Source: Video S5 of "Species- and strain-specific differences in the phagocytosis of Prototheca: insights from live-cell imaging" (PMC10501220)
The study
The authors mix macrophages with Prototheca, colourless algae that infect cattle and humans, and use time-lapse imaging to ask whether, when and how the cells interact with different species and strains.

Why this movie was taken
It is listed as wild-type immortalised mouse bone marrow-derived macrophages (iBMDMs) with P. bovis strain HP40, a bovine mastitis isolate. The stated set-up is PMA activation, three unopsonised algae per macrophage, a x20 objective and 37°C. Single panel: grey is transmitted light; red is LysoTracker Red, a dye for acidic compartments, used here to follow early phagosome maturation. No structures are labelled. The clock runs from 00:00:00 to 00:01:00 over 61 frames; with the stated 1 h of imaging this is probably days:hours:minutes, about 1 min per frame. The methods give 30 s for iBMDMs and 1 min for human macrophages, so frames may have been skipped or the file may be mislabelled. Scale bar 20 µm.

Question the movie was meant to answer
How do the macrophages and algae interact over the hour, and does the red signal change, where and when?

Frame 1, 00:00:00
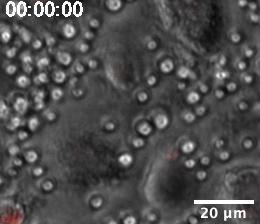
The system pairs mouse macrophages with *Prototheca bovis*, a walled alga that has lost photosynthesis and lives on outside nutrients, including in the cow udder. A macrophage normally binds such a particle through surface receptors, wraps it in actin-driven membrane and seals it in a phagosome. Fusion with endosomes and lysosomes, together with proton pumping by the V-ATPase, then acidifies that compartment. LysoTracker is a weak base that is trapped where pH is low, so it reports acidity, not uptake itself. These algae carry no added antibody or complement, so the macrophages must recognise the wall largely directly; PMA activation may prime them. In other work macrophages readily take up *P. bovis*, whereas mouse macrophages largely ignore *P. wickerhamii* (PMC12153285). The experiment asks whether contact leads to capture, and capture to acidification.

At the start, most algae appear free: compact, refractile bodies, mostly about 3-6 µm across, clustered or scattered between larger, low-contrast bodies that are probably macrophages. They are rounder and smaller than the oval algae in the companion movies listed as HP40, so the species label is uncertain here. Locally they far exceed three per macrophage. LysoTracker is strong in one cell cut off at the lower left corner and faint beside an alga at the edge of a central macrophage. No clear acidic ring surrounds any alga, so these patches are probably pre-existing lysosomes, though earlier uptake in the corner cell cannot be excluded. One still frame cannot separate an alga lying against a macrophage from one inside it.

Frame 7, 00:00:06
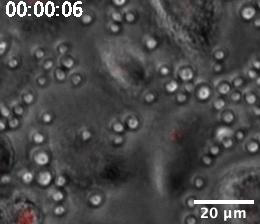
Most of the algae are not yet held by the macrophages. *Prototheca* has no flagella, so their minute-to-minute rearrangement is probably passive, carried by fluid movement while the larger cells largely keep their places. The crowd beside the upper central macrophage thins to a small group. A cluster there keeps roughly the same arrangement for about two minutes, then loses its largest members, which suggests resting or weak adhesion rather than capture. Disappearance from a spot therefore cannot be counted as uptake.

The macrophages are slowly remodelling. The LysoTracker patch in the central macrophage shifts about 6 µm, mostly early, and becomes more compact as that cell's raised edge changes shape, while the alga once beside it moves off. This strengthens the view that the patch is pre-existing lysosomes, perhaps gathered by microtubule transport or carried with the moving cell. By 00:00:06 the upper central macrophage also shows a faint LysoTracker patch on one flank of its raised body, with no alga on it, so this cell too seems to hold acidic compartments of its own. The strongly stained corner cell edges further into view. No alga gains an acidic ring, so phagosome acidification is not yet evident.

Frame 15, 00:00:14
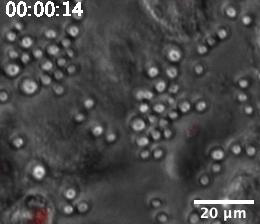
The macrophages are reshaping while the algae still move freely among them. The upper central macrophage keeps a raised body until about 00:00:12, then flattens within two minutes, probably by spreading as actin rearranges, though a focus change could exaggerate this. Its faint LysoTracker patch, still on the same flank at 00:00:07-00:00:08, dwindles from 00:00:09 and is gone by 00:00:12, so its acidic compartments probably spread out or left focus rather than disappeared. The corner macrophage brings its strongly acidic compartment further into view.

From about 00:00:10, loose algae gather into a crowd of around 20 between the flattening cell and the central LysoTracker-positive macrophage. Its membership and layout keep changing, so fluid movement is probably collecting algae in a low gap between cells, rather than macrophages actively recruiting them.

One alga overlaps the central acidic patch at 00:00:11 but is no longer there by 00:00:13, and the signal does not brighten or form a ring. This was probably a passing contact above the cell. The patch shifts about 6 µm over the interval with the adjacent raised edge, nearly half of it after 00:00:12, and becomes dimmer and more diffuse, so its earlier compaction was temporary. Capture and phagosome acidification remain undemonstrated.

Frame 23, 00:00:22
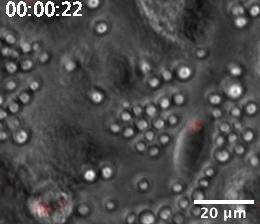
The macrophages are changing shape reversibly while most algae still drain through the gaps between them. The upper central macrophage raises a crescent-shaped edge again by 00:00:15-00:00:17, then flattens, so its earlier flattening was not lasting spreading; actomyosin contraction and relaxation probably drive this cycle.

One alga behaves differently. A small cell beside the tip of the granular macrophage at the top moves no more than about 1.4 µm in any minute, while larger algae come and go around it. Binding to the cell's thin margin would hold it like this; it carries no acidic signal.

The central macrophage becomes a sharply raised, elongated body. Its LysoTracker patch moves only about 2 µm but brightens and compacts at one end from about 00:00:19. No alga sits there, so lysosomes are probably regathering or being stacked as the cell thickens, rather than a phagosome acidifying. The corner macrophage moves about 7 µm into view as a rounded, granular cell, and its acidic compartment breaks from one block into several patches. Algal cargo cannot be confirmed inside it.

The upper-left algal crowd swells and overlaps in layers, then thins by 00:00:22. Such fast turnover fits drifting, and no acidic ring appears.

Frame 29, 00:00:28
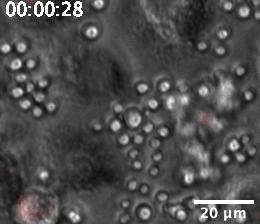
The macrophages keep rearranging their acidic compartments without visibly sealing algae into phagosomes. In the central cell, the LysoTracker patch shifts about 4 µm and becomes rounder and dimmer while the raised body softens, then sharpens again by 00:00:27. A large alga nears the patch at 00:00:24 and a small one at 00:00:26, but neither stays, so this is still probably lysosomal regrouping with cell shape.

At 00:00:28 irregular, out-of-focus material abruptly obscures this cell. Because the patch persists nearby, floating debris or clumped algae probably lie over it; sudden blebbing or rupture is possible but unproven.

The corner macrophage reverses its advance, retreating about 4-5 µm. Its scattered acidic patches merge into a broad mass on one side by 00:00:25, and its total signal roughly doubles by 00:00:26, suggesting lysosomes gathering into focus or a large acidic compartment, though no alga is discernible inside. Algae lined up beside it at 00:00:25-00:00:26 soon disperse, favouring drift over capture. By contrast, the small alga beside the granular top macrophage keeps its place, moving at most about 1 µm per minute while larger algae touch it and leave, so adhesion there is becoming likely.

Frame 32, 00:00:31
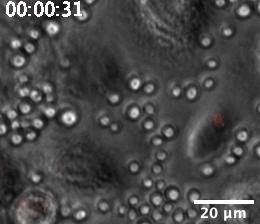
The central macrophage is intact: the material over it clears within a minute, revealing the same raised, elongated body, so passing debris or clumped algae explains the obscuring better than rupture or blebbing. Its LysoTracker patch shifts about 4 µm over the interval and keeps about the same brightness. The bright edge of the body shifts the same way, though less, so lysosomes are probably both carried with the cell and repositioned within it. The patch now lies about 20 µm from where it started while the flat neighbour has stayed put, so this macrophage is crawling, not only changing shape. Algae pass along its sides, but none overlies the patch.

The corner macrophage barely moves, yet its acidic mass fades and fragments after 00:00:29. The central patch stays clear, so general bleaching is unlikely; lysosomes may be dispersing or leaving the focal plane. This weakens the idea of one large acidic compartment.

The small alga at the margin of the granular top macrophage again shifts only about 1 µm per minute, still unstained. Among the drifting algae, a large body looks lobed at 00:00:29-00:00:30, possibly a sporangium holding daughter spores, or overlapping cells; no release is visible. No acidic ring forms.

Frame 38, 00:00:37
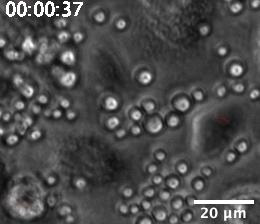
Most algae still travel past the macrophages rather than entering them, but some linger. Layered clumps sweep through the gap above the central macrophage at 00:00:32 and beside it at 00:00:36, each largely gone a minute later, which fits fluid-driven transport. The small alga at the margin of the granular top macrophage keeps its place through both, then moves about 2 µm further along this margin at 00:00:37; staying put while a crowd passes is good evidence of adhesion. A large alga about 5-6 µm across arrives at 00:00:34. With several neighbours, it forms a touching row near the central cell's edge through 00:00:37, shifting only a few µm after 00:00:35. Settling or weak adhesion, between algae or to the substrate, could hold them; no engulfment is visible.

The central macrophage changes from an elongated body to a broader one with an angular edge, probably through actomyosin remodelling. Its LysoTracker patch stays nearly in place but dims to a minimum at 00:00:35, then recovers to about two thirds of its former brightness. The corner macrophage shifts about 4 µm, becomes coarser, and nearly loses its signal. Because both cells have dimmed, my earlier argument against bleaching weakens: bleaching, focus or reduced lysosomal acidity could contribute. No alga acquires an acidic ring.

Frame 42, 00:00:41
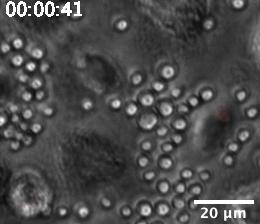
One low-contrast body, about 3 µm across, is now a candidate for attachment to the upper central macrophage. It stays within about 2 µm beside that cell from 00:00:38 to 00:00:41 while refractile algae nearby exchange places. A bound or partly enclosed alga could behave this way, but so could a membrane bleb or debris; it has no LysoTracker signal. That cell again develops a crescent-shaped edge around a compact body by 00:00:41, continuing its reversible contraction. The clearer case is the small refractile alga at the margin of the granular top macrophage, which again moves about 1 µm or less per minute and is still neither enclosed nor stained.

Elsewhere algae pack into the gap between macrophages. The large alga shifts only about 2-3 µm, while neighbours change around it and join the lower group in a nearly continuous strand, suggesting slow settling or wedging within a fluid-fed channel rather than engulfment. The layered crowd at the upper left clears within a minute and is replaced by a looser, flatter group.

The central macrophage's angular edge softens; its acidic patch shifts about 2 µm and stays dim, while the corner cell's signal almost disappears. No alga gains an acidic ring.

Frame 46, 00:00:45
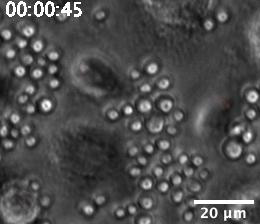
The upper central macrophage now gives its best evidence so far for uptake. From 00:00:42 its raised margin extends into a broad rim, so the roughly 3 µm candidate body, previously at the cell's edge, lies within the cell outline by 00:00:44-00:00:45 after shifting only about 2 µm. Actin-driven ruffling or a phagocytic cup could produce this. At 00:00:45 a trace of LysoTracker signal, barely above background, appears on and just beside the body, which would fit a new phagosome beginning to acidify. However, this cell showed a faint acidic patch on the same flank at 00:00:06-00:00:08 with no alga there, so pre-existing lysosomes beneath a bleb or attached alga are at least as likely, and one weak frame needs confirmation.

The alga at the margin of the granular top macrophage keeps its place within about 1 µm per minute, still unstained, so attachment can last many minutes without visible engulfment. The large alga and two neighbours in the gap also move only a few µm, so settled or weakly adherent packing is replacing free drift there. The corner cell retreats about 5 µm; small algae appear beside it, with no acidic signal, and the central macrophage's patch fades further.

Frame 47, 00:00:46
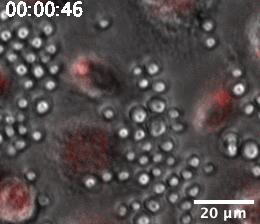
Acidic compartments become visible in nearly every macrophage at once, too synchronously for many phagosomes to have matured independently within a minute. A companion movie in the same one-minute format, showing other cells and algae, lights up at the same frame, so a technical step such as illumination or exposure, or dye addition, is much more likely than a response of these cells. The corner and central cells regain LysoTracker signal where it had faded, so my suggestions of lysosome dispersal or reduced acidity now look weak; fading signal was probably at least partly technical, and brightness before and after this minute cannot be compared as acidity.

The distribution is still informative. In the upper central macrophage, the strongest signal covers the candidate body and trails along the raised rim, confirming an acidic region there. Because it forms a filled patch about 6 µm across rather than a clear ring, clustered lysosomes remain as plausible as an acidifying phagosome. The central cell has a compact patch plus diffuse signal, while the broad, flat macrophage has weak, grainy signal, probably scattered lysosomes.

The drifting algae remain unstained, including three along the flat cell's margin, so contact does not yet show acidic enclosure.

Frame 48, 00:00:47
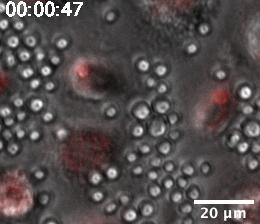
The LysoTracker signal stays at its new level in the macrophages, so the step at 00:00:46 was not a one-frame flash. It rose no further, which still favours a technical step over a wave of phagosome maturation.

In the upper central macrophage, the acidic region shifts only about 1 µm and becomes more compact, while the raised rim rounds into a smoother curve around it. This supports an acidic compartment carried within the cell, but the signal remains a filled patch and no separate algal wall can be resolved. Clustered lysosomes and a small acidified phagosome both remain possible. The central macrophage keeps its patch at one end, and the flat cell's signal stays grainy.

The algae remain unstained. The large alga and its nearest companions shift no more than about 1-2 µm, consistent with settling, while the surrounding crowds rearrange. Algae beside the flat cell also change places, and one appears at its opposite margin, so these contacts still look transient rather than like capture.

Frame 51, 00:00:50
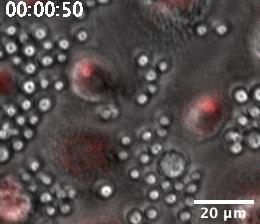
The upper central macrophage is holding its acidic compartment in place while its rim rounds further into a smooth crescent, so cell shape and compartment are for now fairly stable. At 00:00:48-00:00:49 transmitted light shows a ring-like body about 3 µm across with a darker centre inside the acidic region, as a small walled particle or a vacuole would look; LysoTracker fills the whole region rather than outlining it. The ring is no longer clear by 00:00:50 and lies near the resolution limit, so uptake is more plausible but unproven.

The central macrophage rounds up from its elongated form, and its acidic patch travels about 5 µm with the body, mostly by 00:00:49. Cell contraction probably carries the lysosomes.

The large alga in the gap stays until 00:00:48 but is gone with its companions a minute later, so my settling interpretation was too strong; any hold was weak. Pairs of algae likewise leave the flat cell's margin within one or two minutes. A granular body about 8 µm across appears among the algae at 00:00:50, probably a sporangium carried in, since growth could not be so fast.

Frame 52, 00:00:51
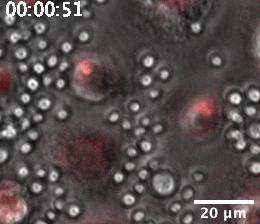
The upper central macrophage keeps its acidic compartment in place: the LysoTracker patch moves less than 1 µm beneath an almost unchanged crescent-shaped rim. The patch is still filled, and the ring-like body seen inside it at 00:00:48-00:00:49 is not distinct now, so the case for a phagosome around an alga gets no stronger and clustered lysosomes remain as likely. The central macrophage's patch shifts only about 1-2 µm along with its raised body.

The algae drift unevenly. Many beside the upper central macrophage keep their relative positions, moving about 1-2 µm, which suggests slower fluid or settling there; none joins the acidic region. In the gap between macrophages, by contrast, smaller algae rearrange and the probable sporangium moves about 7 µm. It stays intact, releases no spores and lacks LysoTracker signal, which fits a free algal body better than a detached macrophage. A lobed algal group below the upper central macrophage is gone, another brief contact rather than capture.

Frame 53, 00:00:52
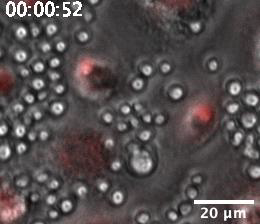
The flat macrophage gains new contacts but shows no capture. Two algae now lie at its margin facing the gap, one overlapping the edge, while its LysoTracker signal stays weak and grainy, without a ring around either. They probably arrived by drift, as earlier short-lived visitors did.

The probable sporangium seems to have travelled about 10 µm toward this cell, and two or three small bodies now crowd one side of it. Spores escaping from a ruptured wall could look like this, but so could loose algae pushed against or over it. Its main body remains about as large as before, so release is unproven.

The upper central macrophage's smooth crescent softens and its shape becomes less even, again suggesting reversible contraction, while its acidic patch stays within about 1 µm. The central macrophage's patch shifts about 2 µm with its body. The alga at the margin of the granular macrophage at the top moves only about 0.5 µm. An alga has occupied this margin for more than half an hour, so stable adhesion is likely there, yet it remains refractile and carries no acidic signal.

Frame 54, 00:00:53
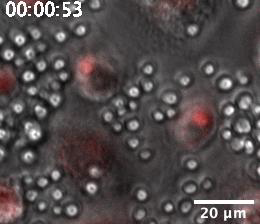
The flat macrophage fails to hold its new contacts: the two algae at its gap-facing margin are no longer there. One alga now overlaps its lower edge and another lies just outside; these may be the same pair carried along or new arrivals. The cell's LysoTracker signal stays weak and grainy with no ring, so these still look like passing contacts.

The probable sporangium has left the gap. No tight cluster of small spores or empty wall remains there, which weakens the idea of spore release and favours fluid carrying the body away whole, though rupture elsewhere cannot be excluded.

The upper central macrophage regains a smooth, rounded rim, so its softening was brief. Its acidic patch moves less than 1 µm and stays filled, leaving uptake unproven. The central macrophage becomes broader and rounder as its patch shifts about 2 µm. Since 00:00:46 that patch has moved about 10 µm, reversing its earlier direction, so the cell is probably moving back as well as reshaping. The alga at the margin of the granular top macrophage remains within about 2 µm, probably adherent, but still outside any acidic compartment.

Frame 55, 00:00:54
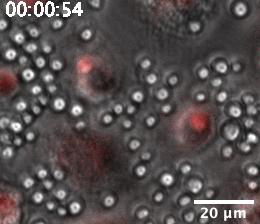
The flat macrophage again fails to retain algae. The two at its lower edge have left, and two others now lie at or just beyond its upper margin, while its LysoTracker signal stays weak and grainy. Replacement within a minute fits drift past the cell better than binding, as does the layered algal clump nearby giving way to separate cells.

The other macrophages hold their acidic compartments steady. In the upper central cell the patch moves less than 1 µm and remains filled, though the far side of its rim fades. The central cell's patch shifts about 1-2 µm as the body rounds further, probably carried by contraction.

At the lower right, one small alga carries faint LysoTracker signal. Because it lies over or beside a diffusely stained macrophage, overlap is as likely as early acidification; persistence would be needed to tell. The alga at the margin of the granular top macrophage again moves only about 1 µm, which continues the long attachment there, and it stays unstained.

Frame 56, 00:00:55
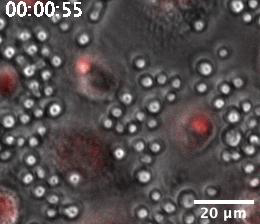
The one alga with LysoTracker signal keeps it for a second minute, so it is now the alga to watch. It sits at the lower right and shifts about 1 µm, while a neighbouring alga stays unstained. This persistence makes chance overlap slightly less likely, and early acidification or dye bound to the wall would fit. However, its signal is only about one and a half times that of the stained macrophage around it, and tints the whole body without forming a ring, so overlap remains at least as likely.

The flat macrophage loses both upper-margin visitors, while one alga now overlaps its lower edge and another lies near its gap-facing side, again turnover rather than capture. The large granular body beside the central macrophage, possibly a sporangium, moves only about 2 µm and stays intact and unstained.

The central macrophage's outline becomes more angular on that side, probably through cortical contraction, and its acidic patch shifts about 1-2 µm. The upper central cell's patch barely moves and its far rim reappears, so the fading was brief.

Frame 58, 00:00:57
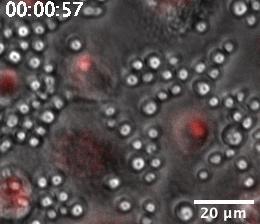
The macrophages keep reshaping while the best alga candidate for acidification weakens. At the lower right, the alga that carried LysoTracker signal is already no brighter than the stained macrophage around it at 00:00:56, and at 00:00:57 an alga about 2 µm away also matches its surroundings. It may be the same cell or a replacement, but the earlier tint was probably overlap with the stained macrophage beneath.

The upper central macrophage loses its bright crescent-shaped rim, mostly after 00:00:56, probably as cortical tension relaxes. Its acidic patch stays within about 1 µm, and an alga now lies near that margin, unstained.

The corner macrophage moves about 4 µm into view as a rounded, granular cell. Its acidic signal now resolves into rounded spots that coincide with bright granules; swollen lysosomes or phagosomes both fit, without a distinguishable algal wall.

The flat macrophage loses its lower-edge visitor by 00:00:56 and its gap-side one a minute later. The probable sporangium barely moves and stays intact, perhaps settled or weakly adherent.

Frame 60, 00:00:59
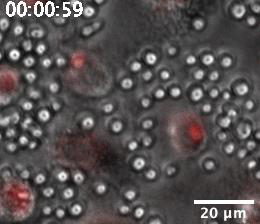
The upper central macrophage contracts again: within two minutes its flattened body becomes an oval with a rim on the side away from the acidic patch. The patch moves about 2 µm, mostly after 00:00:58, and becomes a rounder, sharper-edged body about 4-5 µm across at the cell margin. An alga enclosed in, or lying over, an acidic compartment could look like this, but so could lysosomes gathered in a bulge as the cell contracts. LysoTracker still fills it without a ring, and the alga nearest it at 00:00:59 is unstained.

The central macrophage regains a narrower, raised outline while its acidic patch moves less than 2 µm. In the corner cell, the rounded acidic spots blend into a mass with bar-shaped granules, which makes separate, stable phagosomes less likely.

The probable sporangium moves about 4 µm, mostly in the last minute, among incoming algae, so my suggestion that it had settled or adhered looks weak. The flat macrophage gains another alga near its upper edge, again unstained.

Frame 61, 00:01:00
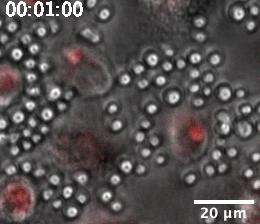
The macrophages finish the hour still reshaping, with no alga clearly sealed in an acidic phagosome. The upper central cell strengthens its crescent-shaped rim as its acidic patch moves about 2 µm outward. The patch loses the round, sharp outline of 00:00:59, which weakens the enclosed-alga reading and favours lysosomes gathered in a contracting margin, though a small phagosome within the cluster remains possible. The central cell's patch becomes more compact but barely moves, and the corner cell's bar-shaped granules blur into a diffuse acidic mass.

The flat macrophage loses its upper-edge visitor, while unstained algae arrive beside the upper central cell. The probable sporangium moves less than 1 µm, intact and unstained. The alga at the granular top macrophage's margin is still in place.

Across the movie, most contacts lasted minutes, but that one persisted for about 45 minutes, moving with the cell margin and never gaining acidic signal, so binding without visible engulfment did occur. Lack of opsonins alone is a poor explanation: companion movies listed with unopsonised *P. bovis* show repeated uptake into LysoTracker-positive compartments. These smaller, rounder algae may differ in species, stage or wall. LysoTracker mainly followed macrophage compartments, and its abrupt rise at 00:00:46 was probably technical. Uptake before imaging or out of focus cannot be excluded.

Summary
Macrophages normally bind particles, enclose them with actin-driven membrane and acidify the phagosome by V-ATPase pumping and lysosome fusion. LysoTracker reports that acidity, not uptake itself. Here, non-motile, unopsonised algae, listed as *P. bovis*, greatly outnumbered the macrophages locally and mostly kept changing position, probably carried by fluid. Contacts mostly lasted minutes: algae beside the flat macrophage were repeatedly replaced between 00:00:47 and 00:01:00. One exception stands out. A small alga stayed at the margin of the granular top macrophage from about 00:00:15 to the end, usually shifting under 1 µm per minute and moving with the margin, without being visibly enclosed or stained.

Meanwhile the macrophages reversibly raised, flattened and rounded, probably through actomyosin remodelling. The central one also crawled: its acidic patch travelled about 25 µm by 00:00:46, then about 15 µm partly back. The corner and central cells' signal had faded by 00:00:35. At 00:00:46 signal appeared in nearly all macrophages at once and largely persisted. A companion movie in the same format lights up at the same frame, so a technical step is likely. The best uptake candidate, a roughly 3 µm body, came within the upper central cell's outline at 00:00:44-00:00:45. It looked ring-like in transmitted light at 00:00:48-00:00:49, but LysoTracker around it was always a filled patch, and the cell had shown a faint patch on that flank at 00:00:06-00:00:08.

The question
The movie answers partly. Interaction was mainly brief contact, as the flat cell's changing neighbours show, plus one attachment of about 45 minutes without visible engulfment. LysoTracker signal did change, and lay mainly in macrophages: weak and local at 00:00:00 and 00:00:31, widespread from 00:00:46. Such synchrony, shared with another movie, argues against phagosome maturation as its cause.

No alga was followed convincingly from binding to an acidic ring. The upper central cell (00:00:44-00:00:49) remains a possible uptake, and the tinted alga at 00:00:54-00:00:55 was probably overlap. Companion movies listed as *P. bovis* do show repeated uptake with acidic staining, and other work finds ready uptake of *P. bovis* but little of *P. wickerhamii* by mouse macrophages (PMC12153285). Because the algae here are smaller and rounder than those, this file may be mislabelled, and it should not be read as showing that HP40 escapes uptake. The single focal plane, coarse resolution and one-minute steps leave earlier, hidden or non-acidified uptake possible.

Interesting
1. Two macrophages concentrate acidity at one end, while the flat cell stays grainy (00:00:47-00:01:00). Lysosomes may cluster around the microtubule-organising centre in contracted, moving cells. The difference is clear, the cause uncertain and the sample tiny. Co-imaging tubulin, LAMP1 and the nucleus, with nocodazole or myosin inhibition, would test this.

2. One alga stays bound for about 45 minutes while most touch and leave. Receptor binding may occur without triggering a phagocytic cup, or the alga may stick to a thin cell margin or the substrate. The retention is clear, its cause is not. Actin imaging at the contact, an outside-only wall label, and matched serum-opsonised algae and zymosan, with and without controlled flow, would separate these.

3. These algae are about 3-5 µm and nearly round, whereas those in the companion HP40 movies are larger and mostly oval. A different species, a population of young spores, or swapped files would fit; I am confident of the difference and unsure of the reason. Genotyping the culture and checking the original file records would settle it.

